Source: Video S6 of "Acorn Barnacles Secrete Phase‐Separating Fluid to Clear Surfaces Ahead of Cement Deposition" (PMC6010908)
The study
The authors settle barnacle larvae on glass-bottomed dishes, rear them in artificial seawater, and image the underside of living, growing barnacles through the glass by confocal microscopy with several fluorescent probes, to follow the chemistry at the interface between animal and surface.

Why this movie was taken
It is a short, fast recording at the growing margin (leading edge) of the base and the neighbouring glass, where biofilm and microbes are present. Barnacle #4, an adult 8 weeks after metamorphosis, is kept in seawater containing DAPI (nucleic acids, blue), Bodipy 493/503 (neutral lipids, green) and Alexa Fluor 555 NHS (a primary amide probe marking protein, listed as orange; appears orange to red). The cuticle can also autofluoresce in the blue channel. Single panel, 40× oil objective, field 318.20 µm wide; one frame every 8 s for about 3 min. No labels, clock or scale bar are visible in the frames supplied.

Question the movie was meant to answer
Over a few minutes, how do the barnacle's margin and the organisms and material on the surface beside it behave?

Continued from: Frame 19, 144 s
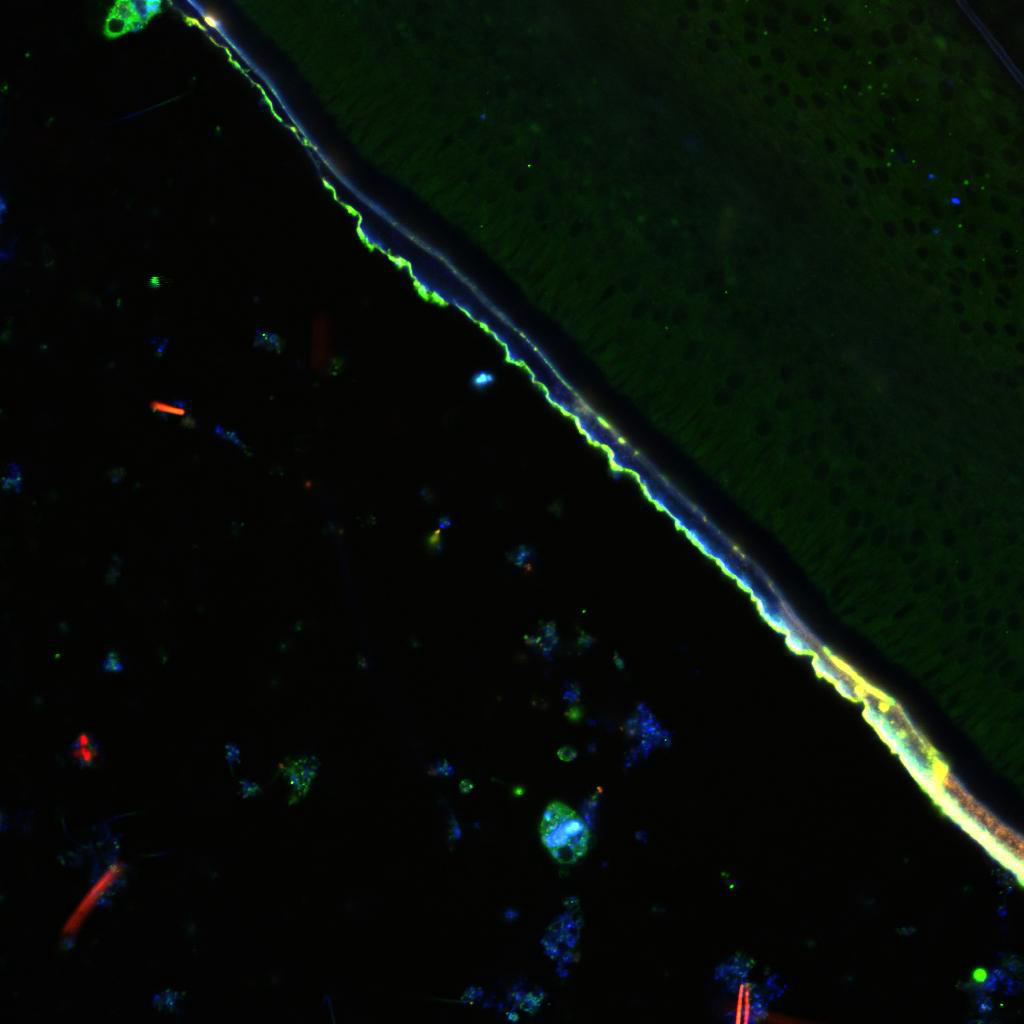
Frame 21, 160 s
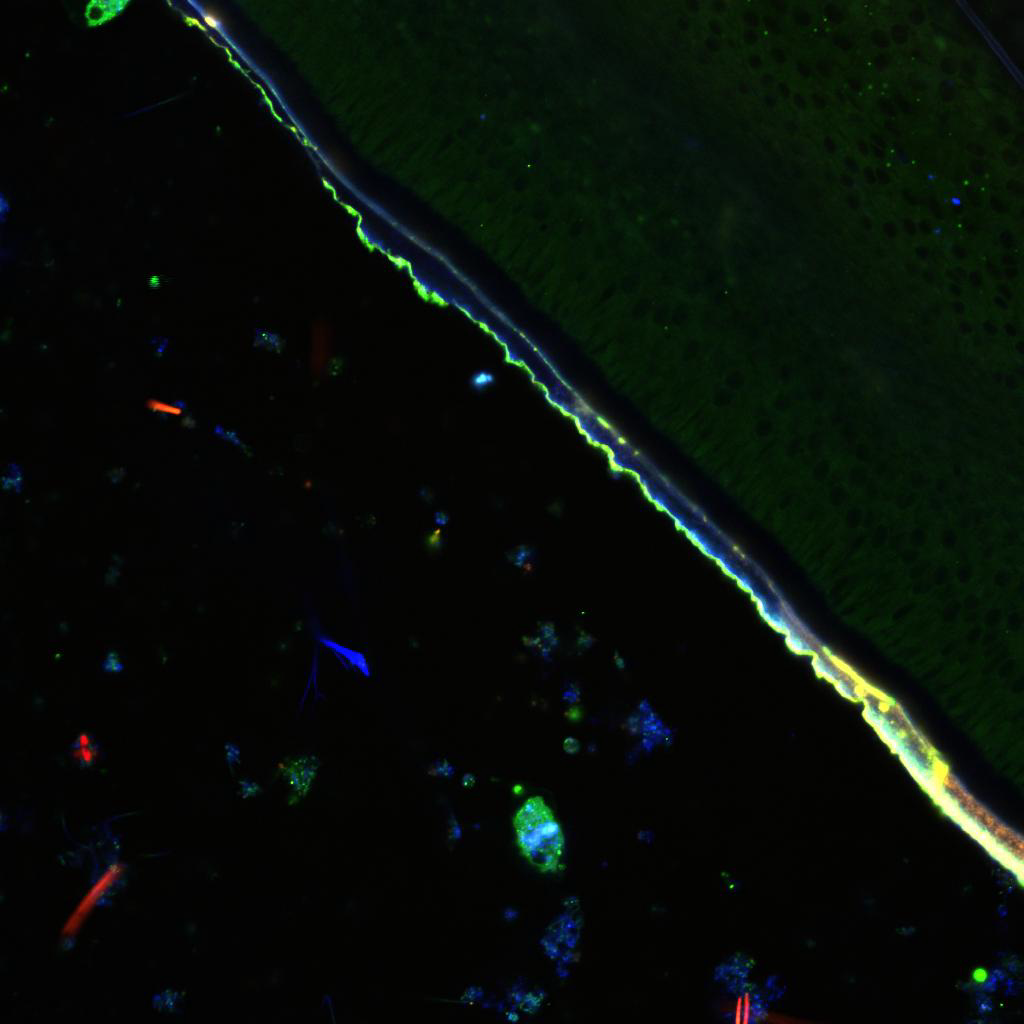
A piece of probably crustacean cuticle has come down onto the open glass. By 152 s a stiff, branched structure, 20–25 µm long with a fan of bristles and a forked tip, lies where none was in focus at 144 s, and it shifts by only about 2 µm afterwards. It shows almost only DAPI-channel signal and no granules, which fits autofluorescent cuticle, perhaps a bristled limb tip or moult fragment. Its owner is not visible, and a tuft of filaments remains possible.

The second protist crawls another 8 µm and stretches to about 24 µm. As its front nears a small Bodipy-rich body on a thin thread, the body drops out of focus at 152 s and is back, brighter, at 160 s, while the thread's far end stays in place. The cell or its fringe probably knocks a tethered cell or droplet out of the plane. The NHS-positive tip of the dragged biofilm is gone by 152 s and a last DAPI-rich speck by 160 s, drawn under the cell or out of the plane. Its vacuole shrinks further, from slow emptying or a change in focus.

The first protist has nearly left the field, still carrying its vacuole. The paired rods slide back 3–4 µm. The barnacle's margin shows no new change.

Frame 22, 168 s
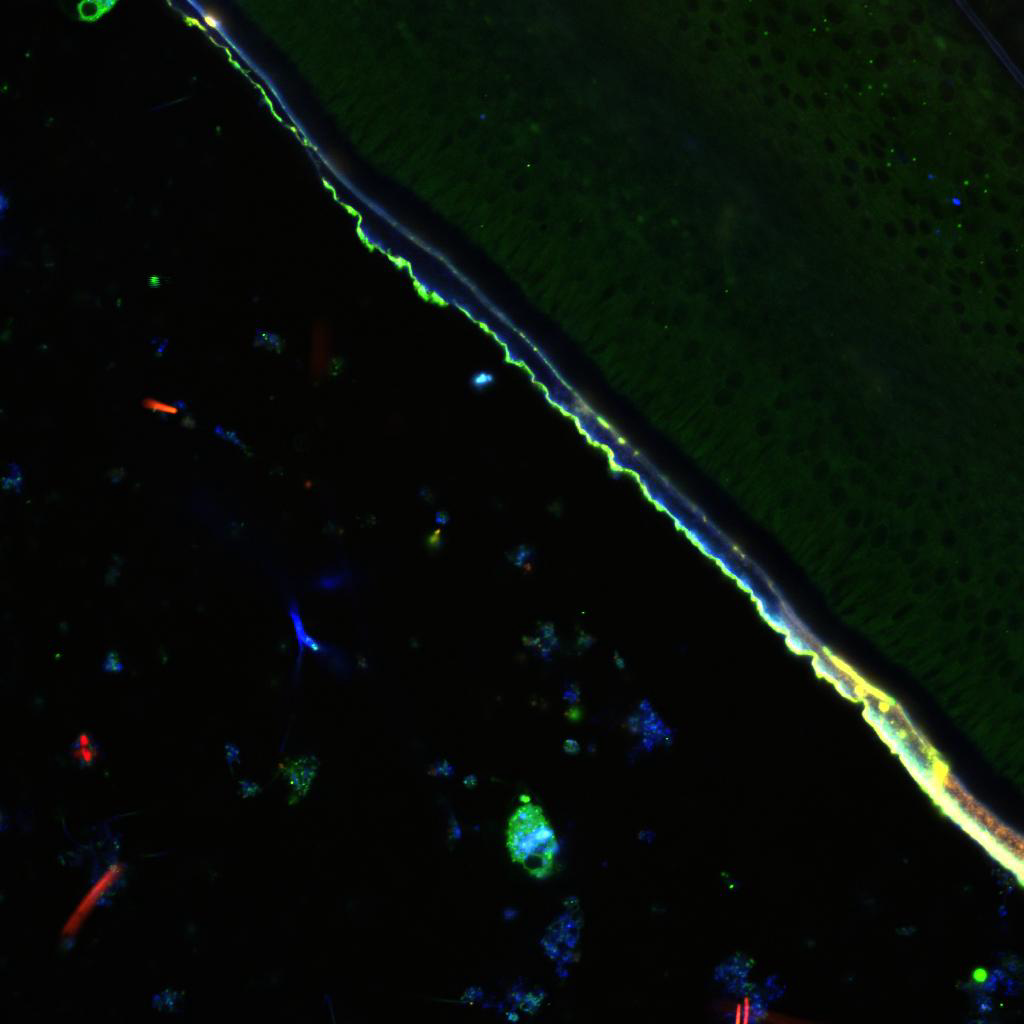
The branched structure, probably a crustacean limb, is not settled after all. In 8 s its fork shifts about 6 µm and the limb bends and tilts, so a different part comes into focus some 15 µm away while neighbouring clumps stay put. Soft DAPI-channel patches appear beside it, as if several appendages belong to one body above the plane. That favours a small living crustacean, perhaps a copepod, over a moult fragment, though a drifting fragment remains possible. A bright Bodipy-positive speck sits at one branch.

The second protist has nearly stopped, moving only 2–3 µm, still away from the rim. The small Bodipy-rich body moves about 4 µm toward its front and now seems to touch it, so the cell is probably drawing it in through slime or a fine extension; ingestion is not shown. The vacuole looks larger and clearer again, to about 6 µm, which suggests that its earlier shrinkage was partly focus.

The first protist creeps about 3–4 µm further out of the field, and the diatoms slide back by up to about 2 µm. The barnacle's cuticle and epithelium have not moved, and its lip keeps its old line, with the thin side strand still present where the first protist pressed it.

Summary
A barnacle widens its base by adding cuticle at the rim, over glass that already carries a biofilm. Here the layered cuticle and the epithelium behind it do not move for 168 s, but the lipid-rich lip in front is soft. One protist, probably an amoeba, bends the lip inward from 32 s, follows it until about 128 s and has nearly left the field by 168 s. The lip is back at its old line by 104 s, keeping a thin side strand at the first contact point.

A second protist travels about 70 µm, ending about 60 µm farther from the rim, at about 0.4 µm/s. It probably took in a rod, likely a diatom (80–120 s), pulled on a bacterial clump (80–112 s) until the clump recoiled (120 s), dragged a torn piece (128–144 s), and met a Bodipy-rich body (160–168 s). Rods, probably diatoms, slide back and forth. From 152 s a branched structure, probably a crustacean limb, appears, then bends and tilts.

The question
The movie answers partly. The margin does not advance measurably, as expected: in a 16-hour recording of another barnacle in this study the edge gains about 2 µm per hour, or about 0.1 µm in 168 s. Its neighbours move within seconds and act on it. A passing protist displaces up to about 20 µm of lip by 1–1.5 µm, and the lip recovers behind it while distant lip stays still. Most biofilm clumps stay attached, but one is stretched, torn and recoils, so the material is partly loose and elastic.

Three minutes in one optical plane cannot show growth, adhesive release or slow turnover. Feeding is supported only by the vanished and reappearing rod; grazing on the lip is not shown. No organism is identified to species.

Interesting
1. The lip bends and springs back (32–104 s), so the lipid-rich border behaves as a flexible flap in front of a firm cuticle. I am sure of the bending; that the protist's faint clear fringe does the pushing is probable. A membrane dye for the protist and a calibrated microprobe on the lip would test contact and stiffness.

2. The clump's stretch, tearing and recoil (96–128 s) suggest that elastic slime links biofilm to a passing cell, which could loosen biofilm ahead of the barnacle. I am fairly sure of the recoil and of the torn tip, less of the link. Lectin staining for polysaccharide, or nuclease and glycosidase treatment, would test it.

3. The probable diatoms reverse direction. The paired rods extend until about 48 s, are back by 88–104 s, extend again by 144 s and partly withdraw by 168 s; a lone rod on open glass also shuttles a few micrometres. Sliding pairs could be a *Bacillaria*-like colony, but tilt could mimic part of this. I am moderately sure. Transmitted light with a separate chlorophyll channel would show the cell walls and number of cells.

